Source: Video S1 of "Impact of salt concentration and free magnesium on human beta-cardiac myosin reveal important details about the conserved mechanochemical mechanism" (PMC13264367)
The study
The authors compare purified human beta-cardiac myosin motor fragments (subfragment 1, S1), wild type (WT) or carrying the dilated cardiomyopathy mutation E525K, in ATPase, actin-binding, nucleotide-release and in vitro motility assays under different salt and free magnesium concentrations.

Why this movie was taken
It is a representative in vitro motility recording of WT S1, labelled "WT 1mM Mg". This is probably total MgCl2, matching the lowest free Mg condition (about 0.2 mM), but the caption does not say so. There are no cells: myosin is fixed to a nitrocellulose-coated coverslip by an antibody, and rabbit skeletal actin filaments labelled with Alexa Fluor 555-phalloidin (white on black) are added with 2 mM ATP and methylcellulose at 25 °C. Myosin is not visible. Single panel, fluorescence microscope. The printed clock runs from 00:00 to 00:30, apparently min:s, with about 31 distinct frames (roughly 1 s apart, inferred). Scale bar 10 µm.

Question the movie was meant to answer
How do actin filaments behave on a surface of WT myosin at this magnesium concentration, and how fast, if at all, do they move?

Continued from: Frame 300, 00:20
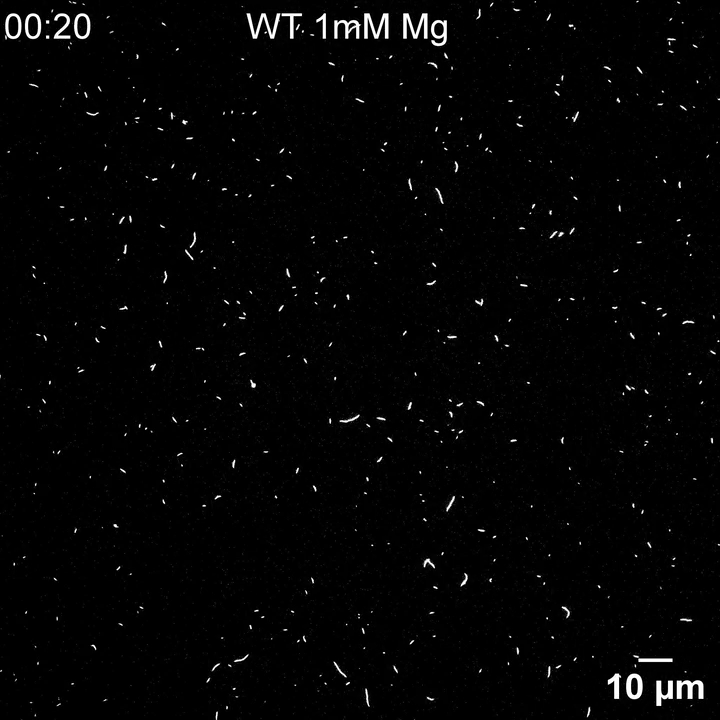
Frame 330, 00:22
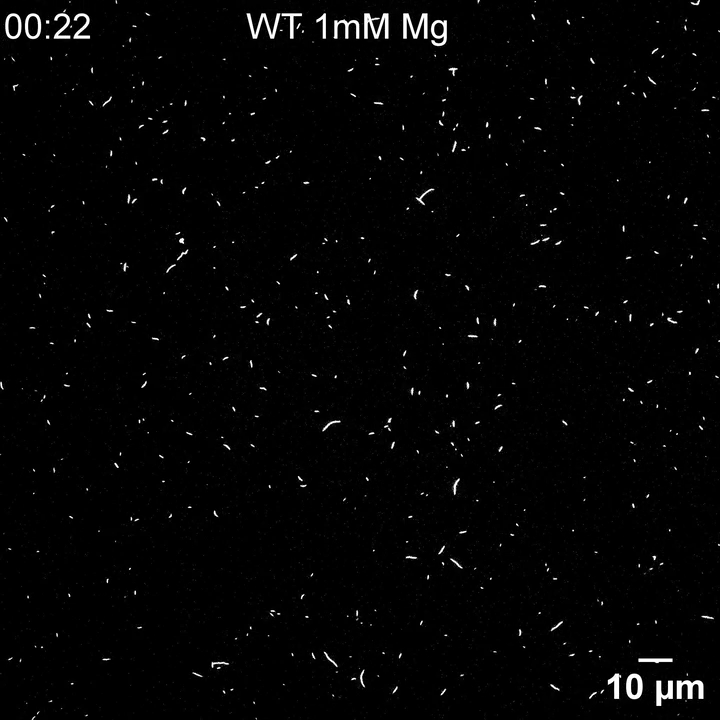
The myosin heads are still pulling each filament in one polar direction, and that explains a structure that could have passed for a break. Below and right of centre, a hook opens into a shallow V, then divides into two rods sliding roughly opposite ways. Halves of one filament would share polarity and should not be driven apart like this, so the hook was probably two filaments in contact. The bright spot left of centre also separates, into two short rods that both move off, so it was an overlap rather than buckling against a stuck head.

Above the centre, a long filament turns sharply: its front hooks over in the first second, and by 00:22 nearly all of it has followed onto a down-left course, where it touches a neighbour.

The 6 µm filament near the centre remains unbroken. It and several others advance about 2–3 µm in each second, showing no slowing. At the upper left, a new compact spot appears where two filaments crossed, its cause unresolved.

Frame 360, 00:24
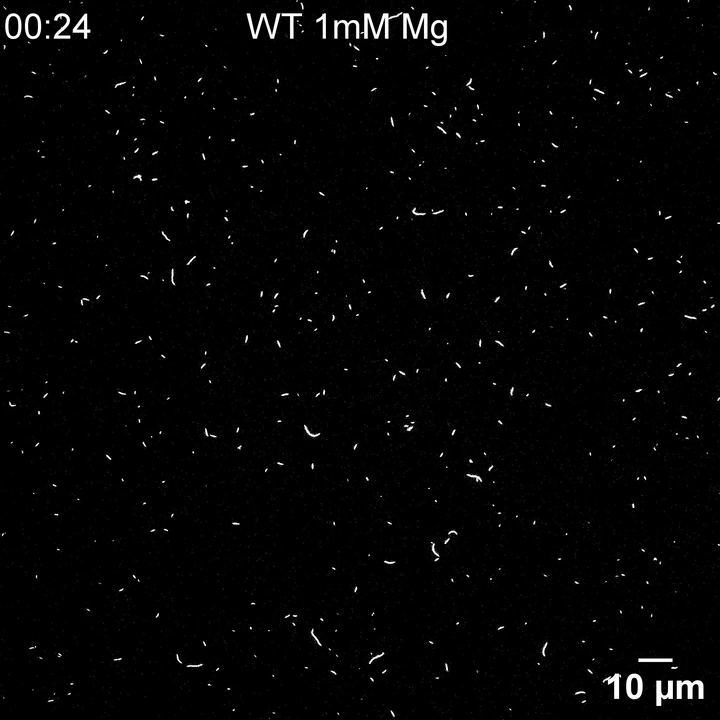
The myosin heads keep steering filaments as well as pulling them, and even a near reversal costs little speed. Above the centre, the long filament clears the short neighbour it had touched, which slides off to the right. By 00:24 its own front has doubled back on a similar course, its tail still following about 3 µm behind in the last second. The 6 µm filament near the centre reverses its curve, hooking its front upward, while another turns about 90° to the right below it. None of these visibly breaks, so a bend alone need not exceed actin's strength.

The compact spot at the upper left opens by 00:23 into one rod of about 4 µm that glides away. The spot and the rod are equally bright, so this was a single filament folded on itself, in a very tight turn or a brief hold, rather than a crossing.

Long filaments on different headings cover about 4.2–5 µm, then 2.5–3.5 µm. This repeats the image-timing pattern and keeps the average near 3 µm/s, with no sign of fading activity. Right of centre, several short filaments gather closely; whether any are trapped is unresolved.

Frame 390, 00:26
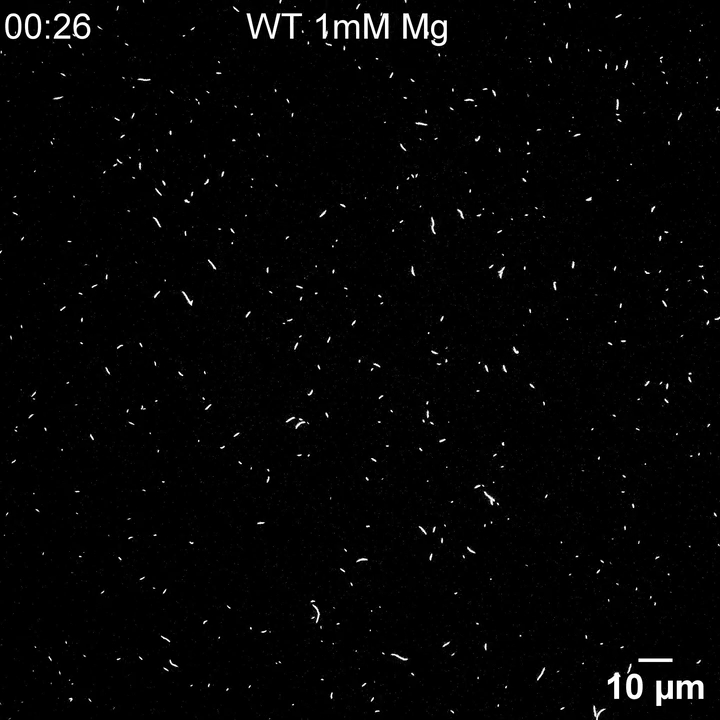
The myosin heads have probably torn the roughly 6 µm filament near the centre. It advances about 3 µm intact to 00:25, leaving its hook almost straight. By 00:26 two short curved rods, each about 3 µm long, lie almost parallel and slightly offset where its front was turning left. Their combined length and brightness match the missing filament, and both lie along its onward course, the leader where the old front and the follower where the old tail should have arrived. Two arriving filaments are therefore a less likely explanation. As in the earlier breaks, heads dragging at a bend probably opposed others pulling behind, straining actin until it gave way, although this filament had survived several tight turns before.

The long filament above the centre turns a comparable corner intact, pointing downward by 00:26. It and a straight rod below it cover about 2–3 µm, then 4–5 µm, repeating the image-timing pattern, with no lasting slowdown.

The short filaments gathered right of centre shift and rearrange together, so they are mostly not trapped.

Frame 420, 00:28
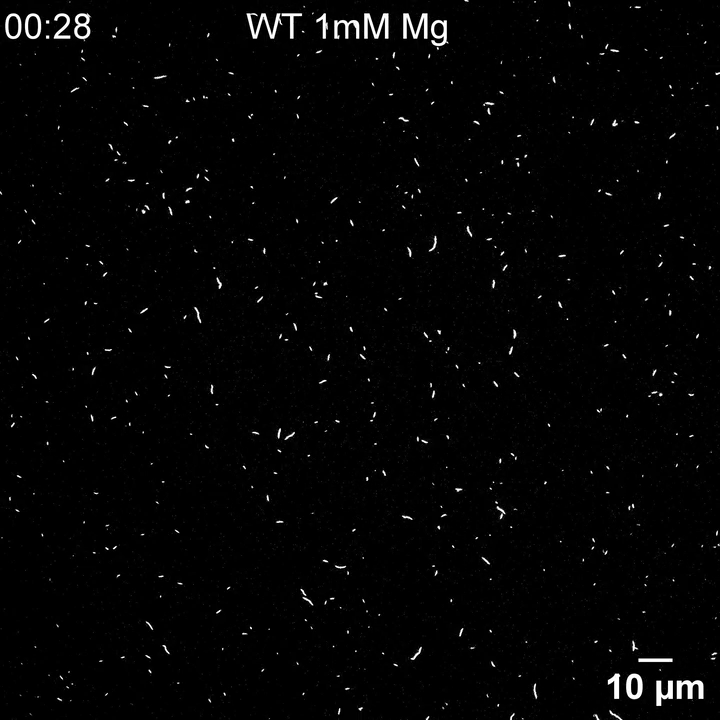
The myosin heads now drive the two possible fragments near the centre in the same general direction, as expected if both came from one polar filament. The leading rod turns steeply downward and the one behind heads down-left, each advancing about 2–3 µm per second. Shared heading supports the break without proving it. They no longer follow one path: separate rods have separate tips, so each is steered by the heads it meets.

Above the centre, the long filament keeps sliding down and curves its front left, while a shorter rod slides up past it. Despite their different lengths, both make about 2.5–3 µm in each second, so gliding near 3 µm/s persists without visible fatigue.

The short filaments grouped right of centre have largely separated, so they were neighbours or crossings, not a trapped cluster. At the upper right, a moving rod becomes a compact bright spot with a stub; a tight turn, a crossing or buckling against a stuck head could explain this.

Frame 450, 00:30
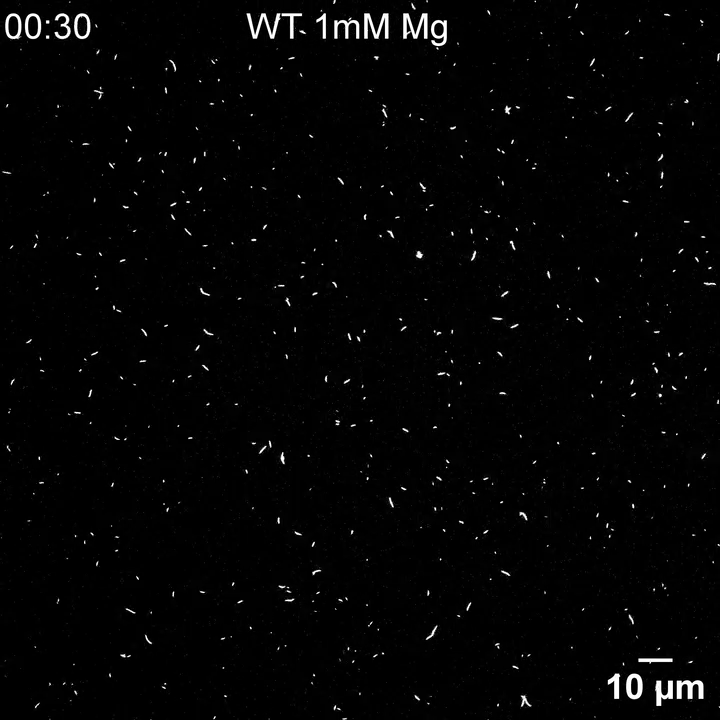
The myosin heads have driven the long filament above the centre into what is probably a jam. At 00:29 it is still a gently curved rod of about 4–5 µm with its front pointing left; by 00:30 a compact bright spot sits where that front was. Probably a stuck head caught the tip while cycling heads pushed the rear into it. A very tight loop could look similar, and the movie ends before it resolves.

At the upper right, the earlier spot with a stub has given way to a rod that glides off, so it was no lasting trap.

The two possible fragments near the centre diverge: most likely the leader swings down-left while the follower turns downward. They and the long filament near the lower edge cover about 4–4.5 µm, then 2.5–3 µm, the usual clock-rounding pattern. Wild-type heads therefore sustain gliding near 3 µm/s to the end without visible fatigue, though testing magnesium's effect needs a comparison.

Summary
Unlabelled human beta-cardiac myosin heads on the glass use ATP to pull phalloidin-stabilised actin. They work out of step and cannot walk away, so the filaments glide lengthwise instead, in every direction equally, which excludes drift. Gliding continued to 00:30 at about 3–3.5 µm/s with no slowing. Fronts turned sharply and tails followed the same track (00:04, 00:17, 00:24), probably because heads grip each wandering tip and then guide the rest. Most clumps were crossings that separated within seconds, and oppositely moving filaments passed each other (00:08, 00:19). A few dots stayed fixed, probably held by inactive heads. Two filaments crumpled at one spot and then escaped (00:01–00:05, 00:08–00:11), each leaving a faint speck behind, and another ended in a compact spot (00:30). Heads also tore actin: four long filaments were replaced by pieces that matched their brightness (00:05, 00:11, 00:18, 00:26), after compression or at bends. Across the field, separate filaments rose from about 280 to 365 while those of 4 µm or more fell from about 33 to 8.

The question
Largely answered. On wild-type myosin in this condition, most filaments glide smoothly and continuously in all directions, from the first seconds to the end. Every third step is long (about 4.2–4.6 µm, against 2.4–3.0 µm for the others) for all filaments at once. The same rhythm appears in the study's other three movies at quite different speeds, so it comes from image timing, not the motors. Averaged over the cycle, typical speed is about 3.1 µm/s at first and 3.5 µm/s at the end, if the printed clock and scale bar hold. This is fast beside the 1.4–1.6 µm/s reported for the same type of fragment at 22–25 °C in other work (PMC5220080, PMC9691020). In the companion wild-type movie labelled 10 mM Mg, filaments make only about 0.4–0.5 µm/s. That direction fits magnesium slowing the heads' release, but it is one recording each, the surface there is patchier, and extra salt could also act. The label's free magnesium remains uncertain.

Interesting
First, filaments become shorter and more numerous while their summed visible length stays near 650 µm. That is what tearing predicts; long filaments leaving and short ones landing would have to balance by chance. I am fairly sure that myosin fragments the actin, as reported elsewhere (PMC7948409). Counting lengths at several head densities, with and without ATP, would test it.

Second, filaments of different length cover similar distances (00:05, 00:07, 00:28): from 1.2 to over 4.5 µm, typical steps differ by only about 10%. This fits detachment of bound heads limiting speed, but length independence alone does not prove it. I am sure of the pattern and moderately sure of the cause. Measuring speed against length at several head densities and ADP levels would test it.

Third, stalls are rare and can end within a few seconds, and the speck left at the site suggests that a stuck head keeps a scrap of actin when the rest is pulled away. I am moderately sure for the two cases seen. Removing inactive heads by actin sedimentation with ATP, then counting stalls and new specks, would test it.

